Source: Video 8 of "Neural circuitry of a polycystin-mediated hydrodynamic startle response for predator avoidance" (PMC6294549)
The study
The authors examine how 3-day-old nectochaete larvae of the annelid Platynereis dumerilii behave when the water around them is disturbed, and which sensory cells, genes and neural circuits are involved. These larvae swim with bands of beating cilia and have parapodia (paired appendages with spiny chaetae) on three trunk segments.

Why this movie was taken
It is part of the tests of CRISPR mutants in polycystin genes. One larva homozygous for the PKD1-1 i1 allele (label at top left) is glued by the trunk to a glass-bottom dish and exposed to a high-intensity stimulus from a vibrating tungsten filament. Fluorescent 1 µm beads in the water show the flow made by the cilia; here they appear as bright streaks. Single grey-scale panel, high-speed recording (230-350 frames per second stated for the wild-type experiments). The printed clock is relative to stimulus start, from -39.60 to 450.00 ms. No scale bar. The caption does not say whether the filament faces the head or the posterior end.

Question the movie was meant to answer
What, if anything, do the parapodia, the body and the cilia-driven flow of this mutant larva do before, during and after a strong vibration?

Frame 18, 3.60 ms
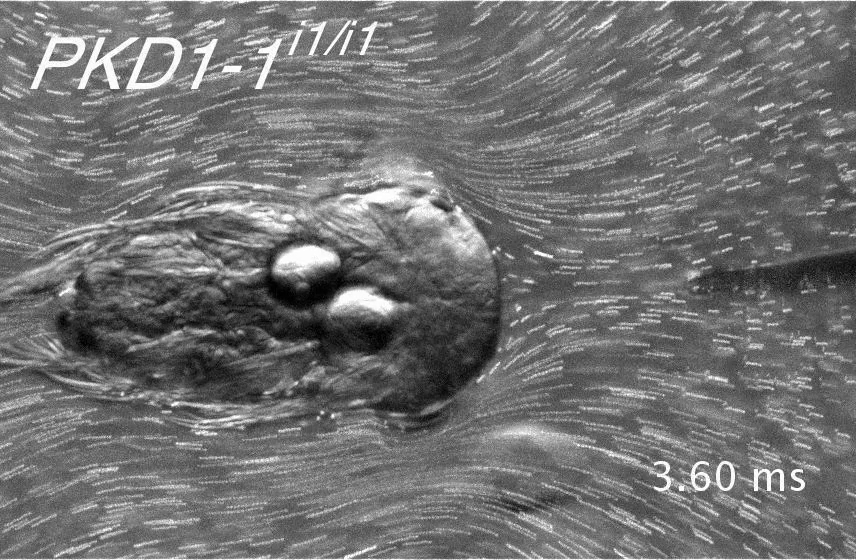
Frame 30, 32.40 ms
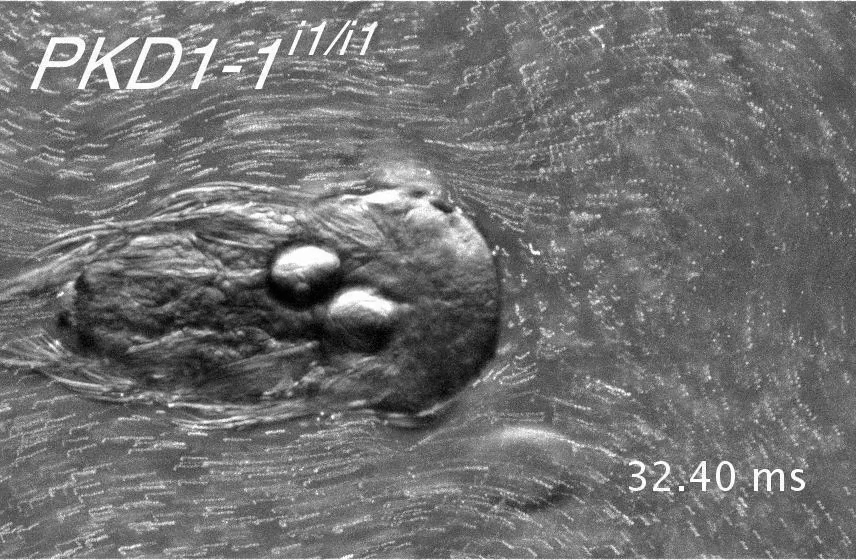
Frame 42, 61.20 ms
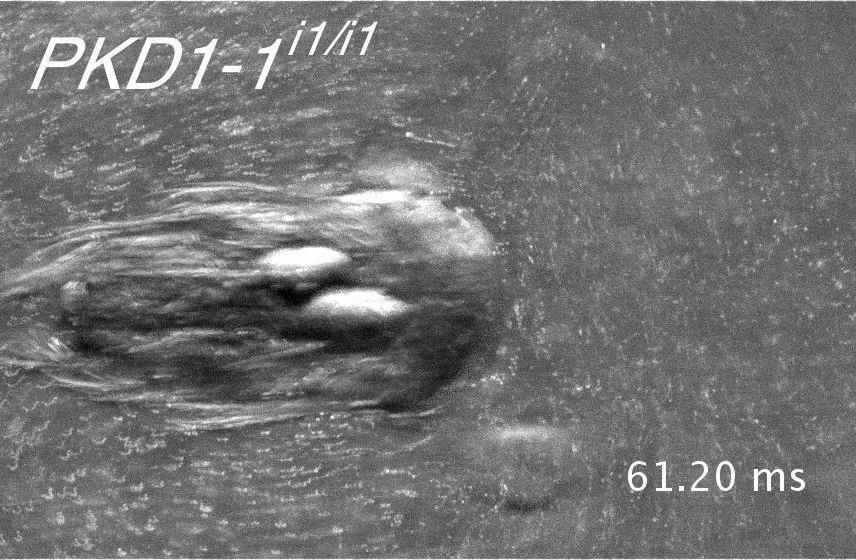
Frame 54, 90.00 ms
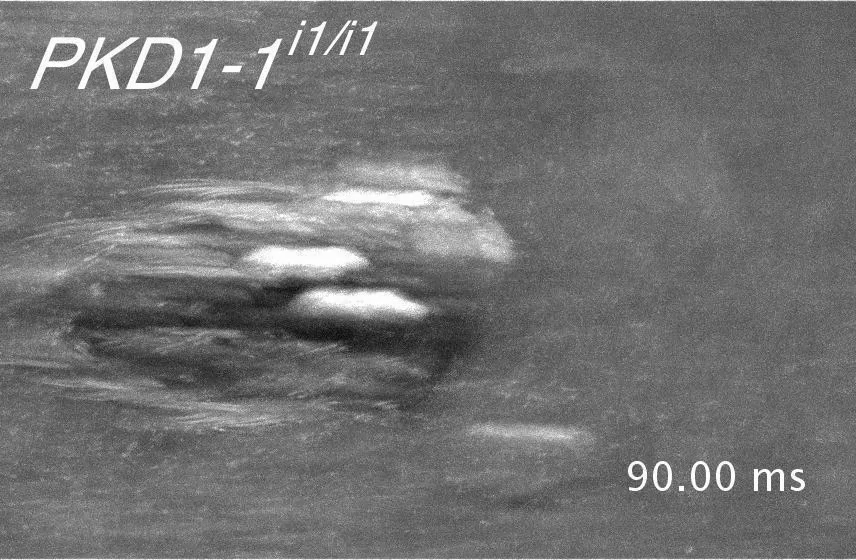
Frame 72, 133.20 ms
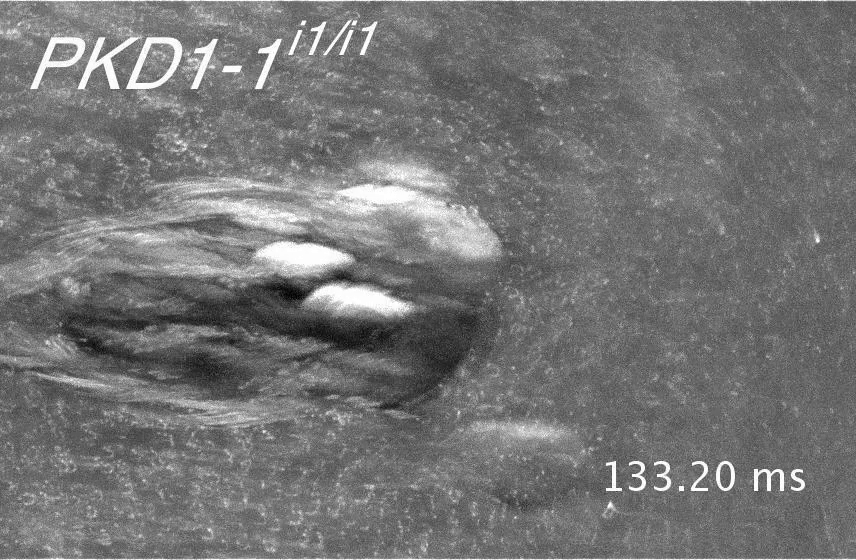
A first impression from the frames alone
A tracer bead near the prototroch seems to stop advancing at about 46.8 ms, leaving room for a brief ciliary arrest in the mutant. Frames: one bright bead beside the prototroch has a tailward leading end and a track behind it at 46.80 ms. At 61.20 ms the leading end is at nearly the same place while the track behind has shortened. At 75.60 ms little more than the same dot remains. Around it, other tracks beside the trunk also shorten from 18.00 to 46.80 ms, before the body is strongly rocked. Knowledge: water at this scale stops almost at once when cilia stop, and wild-type larvae arrest their cilia on stimulation. Inference: the prototroch may have paused for tens of milliseconds, through an input that does not need PKD1-1, while the parapodial branch stayed silent. This would split the two outputs of the startle. Main alternative: each frame appears to combine several exposures, so the dot may be an old position kept in the image while newer positions are blurred by shaking. Stimulus-driven flow could also hold beads back.

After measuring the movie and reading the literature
"Stopped" bead is a leftover of stacked exposures
A bright bead that seems to stop beside one shaken mutant worm larva is an old position held on screen because each image stacks several exposures, and water flow is back at its usual pace once it can be measured again, with about 85 ms in between that cannot be read.

A PKD1-1 mutant larva is said to lack the startle. The lead proposed that it still briefly halts its swimming cilia, because a bead beside the prototroch seems to stop at 46.8 ms and sit still until 75.6 ms. The evidence is one bead in one trial.

Some needed tests cannot be run: no raw exposures, no direct view of cilia, no dead larva, no second mutant trial. Flow is not reliably readable from about 47 to 133 ms.

The stillness of the dot comes from the display. The movie has 35 distinct images, each behaving like a stack of the brightest values over about three steps. New bright pixels anywhere in the water last three images and then mostly vanish. The dot does the same: identical at 46.8, 61.2 and 75.6 ms, gone at 90.0. In isolated new content it is there only at 46.8 ms. The trailing track shortens because old exposures drop out.

One fact survives. The bead's last advance was shorter, 17 px against 40. Nearby water was slower on the lower flank, faster on the upper-left flank and reversed near the prototroch. Flow made by the filament is the likelier cause, but this is untested.

Does the flow stay down? At 130-215 ms drift is at least as fast as before the stimulus in 5 of 5 regions, from 21 of 30 usable steps, with wide intervals. The same code finds slow or reversed flow in 12 of 12 regions of three wild-type trials of Video 2. Droplets on the larva stay put after 147 ms, so the drift is water moving.

Three results point the other way. At 104-133 ms the readable steps show little or no tailward flow; strong rocking then could cause this, but so could a pause. Single later steps dip. A fitted path over the gap suggests a shortfall, though it is inconsistent. A pause hidden inside the blurred period is therefore not excluded.

The paper goes further than this one movie: it states that ciliary arrests were absent in mutants and plots mutant trials as NoClosure, with ten PKD1-1 i1/i1 larvae. Spontaneous arrests by cholinergic ciliomotor neurons are known, but no residual response to vibration was found in print.

Verdict: the persistent dot is a stacking artefact, and the proposed split of the startle outputs is not supported. Nothing new is left.

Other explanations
1. Brief PKD1-1-independent ciliary arrest confined to about 45-133 ms: about 5%. For: shorter last advance, slower lower flank at 32-47 ms, no tailward drift at 104-133 ms. Against: upper-left flank faster at 32-47 ms; full pace by about 133-147 ms, whereas the 3 wild-type trials were still slow at 130-215 ms; paper scores NoClosure throughout.
2. Filament-driven flow or dish rocking explains the shorter last advance and the patchy flow: about 65%. For: reversed drift near the head, zigzag tracks, rocking seen in the droplets. Against: no cilia-free control; rocking in the droplets is barely visible before 61 ms, so at 32-47 ms water motion from the filament is the likelier part.
3. Focus change, overlap or a nearly still single exposure explains the saturated dot: about 25%; not separable.
4. Spontaneous arrest, known in these larvae (PMC5531833), coinciding by chance: about 1%.

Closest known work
Nearest: PMC6294549 (source, opened): same genotype, stimulus and bead readout; reports closures absent, opposite to the lead. PMC5531833 (opened, passages): spontaneous whole-body ciliary arrests driven by cholinergic ciliomotor neurons; an arrest without PKD1-1 is thus possible in principle, but that work has no vibration and no mutant. PMC7017327 (not opened; title and abstract only). Four searches found no residual ciliary response in PKD1-1 mutants. Left as new: nothing.

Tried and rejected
Bridging the blurred gap with bead-pattern correlation: conflicting shifts near the null (99% z=4.96), and a fitted path that suggests a shortfall but jumps by up to 55 px per step; not used either way. Measuring body motion from isolated slices: low z (2-5.6) and implies drift that the droplets rule out; replaced by droplet positions. Reading disordered tracks at 147-205 ms as a stop: rejected, mean drift is at full pace.

